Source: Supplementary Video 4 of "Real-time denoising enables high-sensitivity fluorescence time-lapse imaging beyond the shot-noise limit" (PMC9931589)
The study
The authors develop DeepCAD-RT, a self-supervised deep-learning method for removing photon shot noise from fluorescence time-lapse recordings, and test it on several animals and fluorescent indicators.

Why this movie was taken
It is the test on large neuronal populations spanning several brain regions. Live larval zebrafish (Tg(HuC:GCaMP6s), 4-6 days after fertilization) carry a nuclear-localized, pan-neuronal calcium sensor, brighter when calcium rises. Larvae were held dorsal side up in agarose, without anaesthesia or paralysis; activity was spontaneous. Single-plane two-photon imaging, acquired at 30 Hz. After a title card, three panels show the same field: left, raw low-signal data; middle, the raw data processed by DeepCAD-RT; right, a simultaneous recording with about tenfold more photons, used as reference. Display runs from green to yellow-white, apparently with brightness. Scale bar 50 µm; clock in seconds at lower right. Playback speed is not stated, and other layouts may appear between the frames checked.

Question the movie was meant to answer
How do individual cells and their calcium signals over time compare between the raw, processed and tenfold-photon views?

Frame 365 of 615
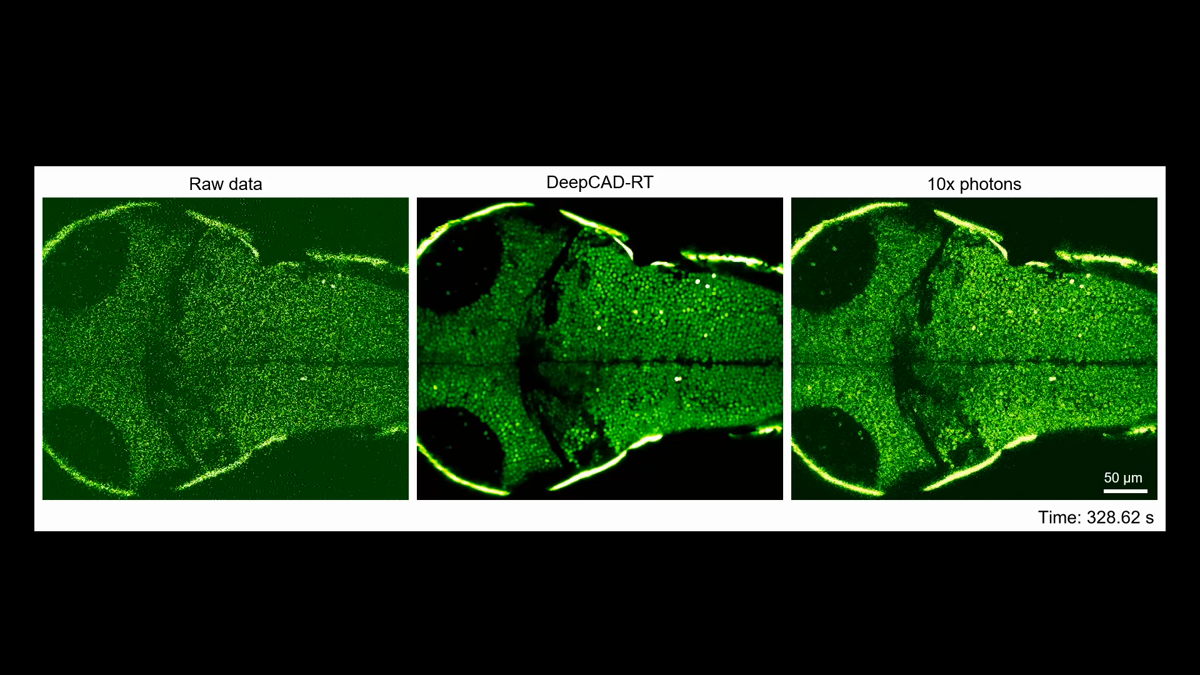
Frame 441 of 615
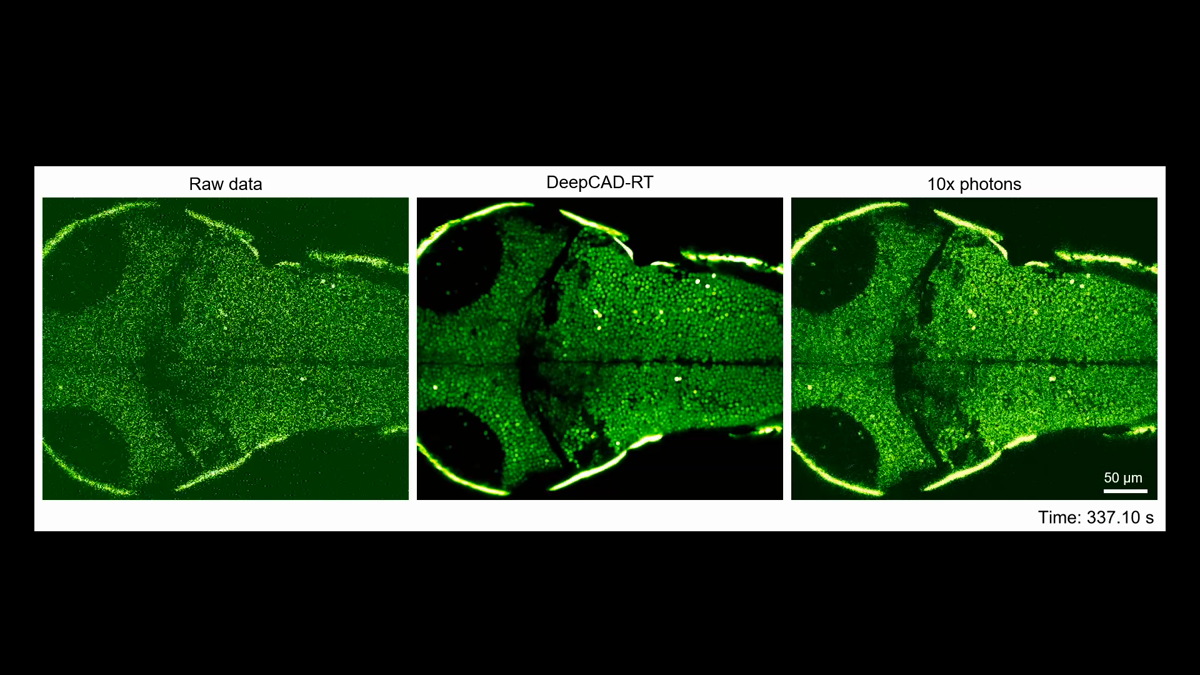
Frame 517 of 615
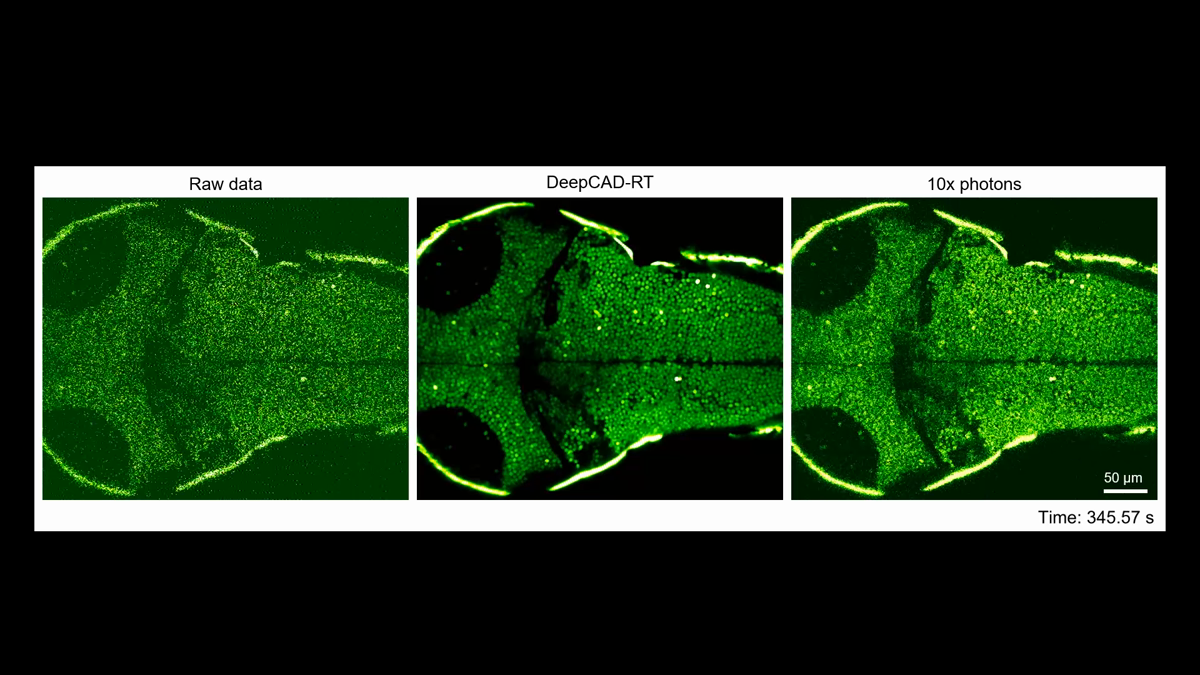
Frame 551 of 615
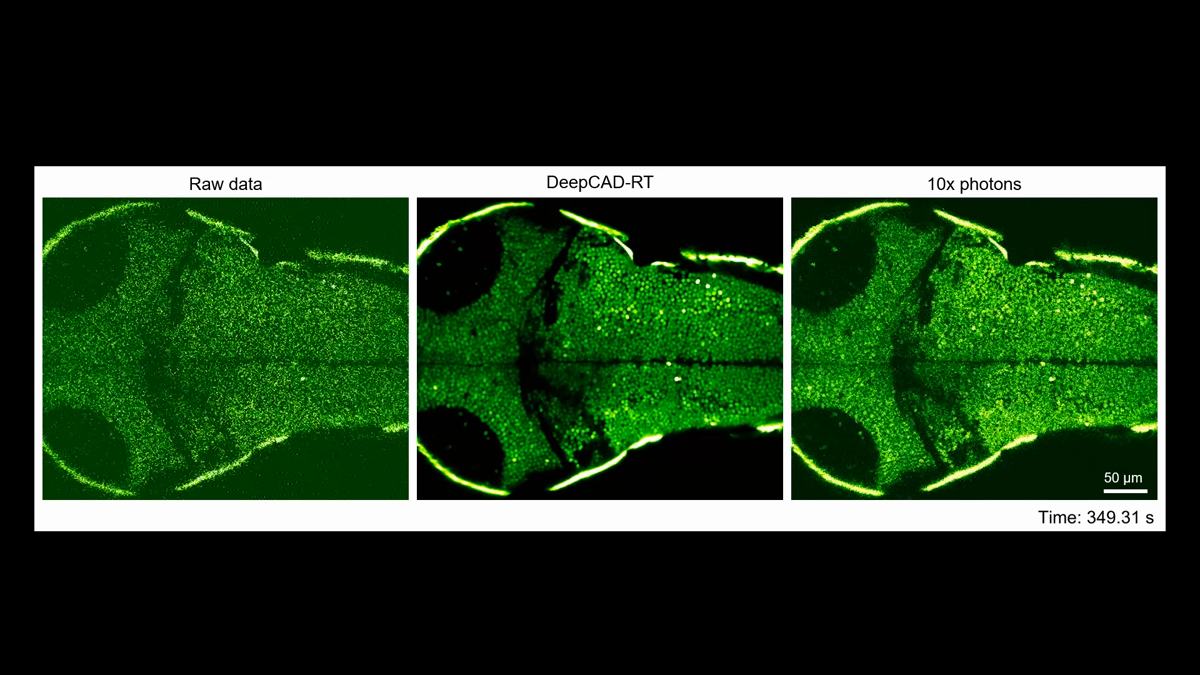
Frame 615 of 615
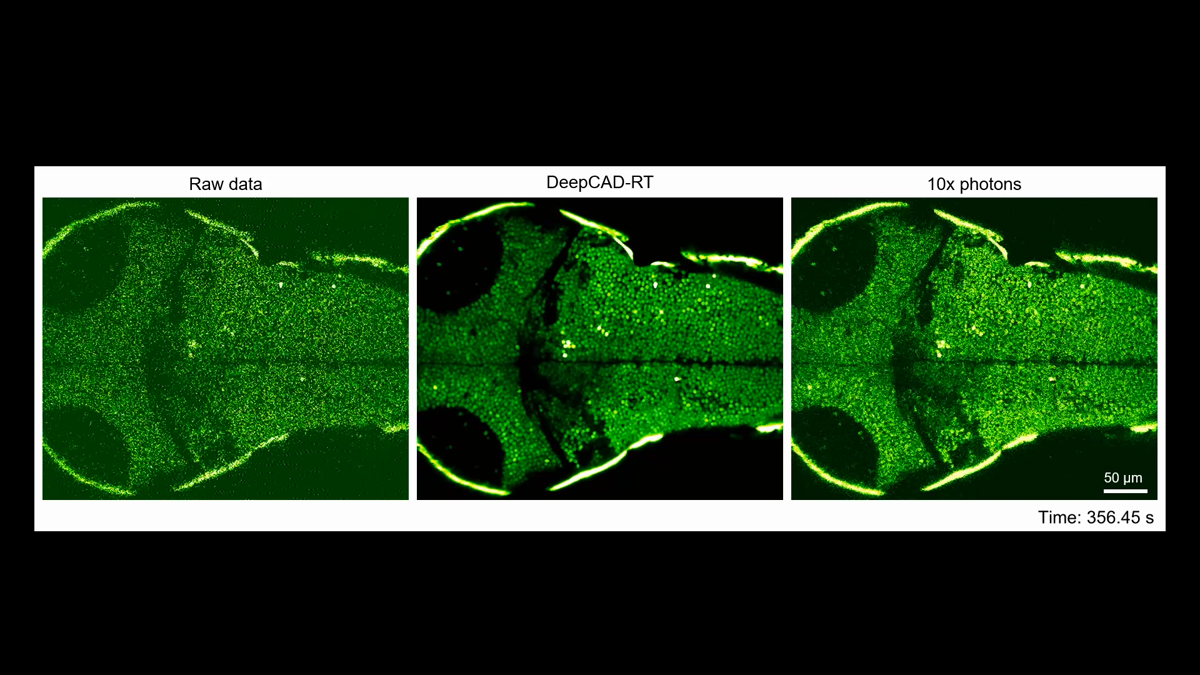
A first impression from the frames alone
Mirrored anterior hindbrain clusters fire after movement begins and stay bright about as long as the body shift is held. Seen: the skin beside the rear hindbrain shifts from about 348.7 s, and scattered hindbrain cells rise from 348.64-349.31 s. The two clusters become bright only by about 350.4 s, stay strong until about 353 s and fade by 356 s. The skin shift peaks over 350.7-353.8 s. Known: sensor rise is slower than spiking, but cells in the same field rose within about a second, so sensor lag alone does not easily explain a later group. Inference: the clusters may report the consequence or maintenance of movement (posture hold, sensory feedback, effort or arousal) rather than launch it. Their left-right symmetry despite a one-sided skin shift fits a non-directional state signal. A small bilateral modulatory nucleus is one speculative identity; reticulospinal or cranial motor groups are others.

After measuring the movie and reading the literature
Mirrored hindbrain cell clusters glow during a squirm
During the one large body movement in this film, seven cells in two small matching groups, one on each side of a zebrafish larva's hindbrain, began to brighten within about a quarter of a second of the skin moving and dimmed as the body returned, so they do not clearly start late, and what drives them is untested.

The decisive tests for what drives these cells (tail or motor-nerve recording, paralysis, many movements) cannot be run on this movie. It holds one fish, one large movement and one small twitch.

The larva is held in gel but not paralysed. The skin beside the rear hindbrain begins to shift at about 348.7 s, holds its new position from about 351 s and returns from about 353.6 s. During this, two compact groups of nuclei, seven resolved in all, brighten at mirrored places in the anterior hindbrain, about 60 and 57 µm from the midline. They are present in the raw, denoised and tenfold-photon panels and rise and fall together. A focus effect is unlikely: neighbouring non-responding cells change by under 3 units, against about 300 in the clusters, and the tissue shifts by at most 0.2 pixel.

The reader's claim that they become active only by about 350.4 s, as a later group, is not supported. Their mean leaves baseline at 348.89 s, one sample after the skin, and is half-risen before the skin is half-shifted. The seven nuclei do not differ from all 32 responding caudal nuclei in half-rise time, though seven is few. A simple on/off step with slow sensor rise fits them best with onset at 348.62 s.

Some results go the other way. Fourteen of the 32 caudal nuclei, picked for being early, lead by 0.45-0.67 s. The step fit also puts caudal cells earlier, but poorly and with a different decay, so sensor rise alone does not explain every difference. A short lag is not excluded.

What stands is that the activity lasts about as long as the movement. The twitch at 330.4 s adds little: four of seven cluster nuclei and 13 of 32 caudal nuclei respond, and small responses are common in both groups. Movement-linked drive or state is my first choice (about 55%), posture or feedback second (about 35%). No cell identity can be assigned.

The paper uses the recording only to test denoising. Its slice figure passes in front of the clusters, and its other fish recording is of the tectum. The nearest published result I opened is Severi 2018: paired oval hindbrain regions with prolonged activity that sometimes follows tail bend. The ARTR is paired too, but its sides alternate. What is left as new is a modest case: a compact pair active through one long spontaneous movement. Repeating it with tail recording, then with paralysis, would separate drive from feedback.

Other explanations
1. Feedback or posture-hold signal (first reader), about 35%. FOR: on for as long as the shift is held; the surviving lag of some tenths of a second behind early caudal cells; little response to the brief twitch. AGAINST: no clear delay after the skin, and half-rise comes before half-shift; skin position alone fits worse than a step (0.88 v 0.994), though the step has more free parameters. Fast touch or stretch feedback is not excluded at 0.22-s sampling.
2. Focus or tissue-shift artefact, about 5%. FOR: brightness tracks the shift; fast decay (0.6-1.6 s); neighbour pattern correlation dips from 0.97 to 0.92-0.93. AGAINST: neighbours change by under 3 units against about 300; shift at most 0.2 px; similar decays in the still fish; a medial group stays bright after the return.
3. Other, including activity unrelated to this movement that coincides with it, about 5%: one large event cannot exclude it.
Identity (noradrenergic, motor nucleus, reticulospinal): no marker, depth or atlas; unassigned.
Denoising artefact: excluded, present in raw and 10x panels.

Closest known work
Nearest: PMC6134141 (Severi 2018, opened), calcium imaging of restrained moving HuC:GCaMP5G larvae. Same: bilaterally paired oval regions in the widest part of the hindbrain with prolonged activity, in some cases following tail-bend amplitude; also a swim-locked glycinergic stripe. Differs: visual stimulation, ovals mainly stimulus-locked, stripe medial. Left as new: only that a compact pair is active through one long spontaneous movement.
PMC10545542 (2023, opened): mesencephalic locomotor region at the isthmus/r1 boundary, about two-thirds of its motor-correlated cells scaling with bout vigour; lateral medullary V2a cells for struggle. Differs: I could not register the clusters to it; it had tail recording.
PMC4841782 (Dunn 2016, opened): paired ARTR clusters in r2-3 in spontaneous locomotion; mostly antiphasic and turn-tuned, whereas here both sides rise together.
PMC12393609 (2025 preprint, opened): two-photon H2B-GCaMP6s in head-held larvae with struggle scored and motor-associated hindbrain groups; no matching pair in the passages read.

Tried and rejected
Clearly late cluster onset: not found, though a lag of some tenths of a second behind 14 selected caudal cells remains. My earlier claim that the clusters ignore small movements while caudal cells do not: withdrawn, because per nucleus 4 of 7 cluster and 13 of 32 caudal cells respond to the twitch, and 14 of 32 caudal cells also respond at under 15%. One sensor kernel for all cells: fails. Movement before 348 s: not established. Focus or drift and saturation as causes. Extended Data Fig. 6d and Video 3 as repeats: neither covers the clusters.

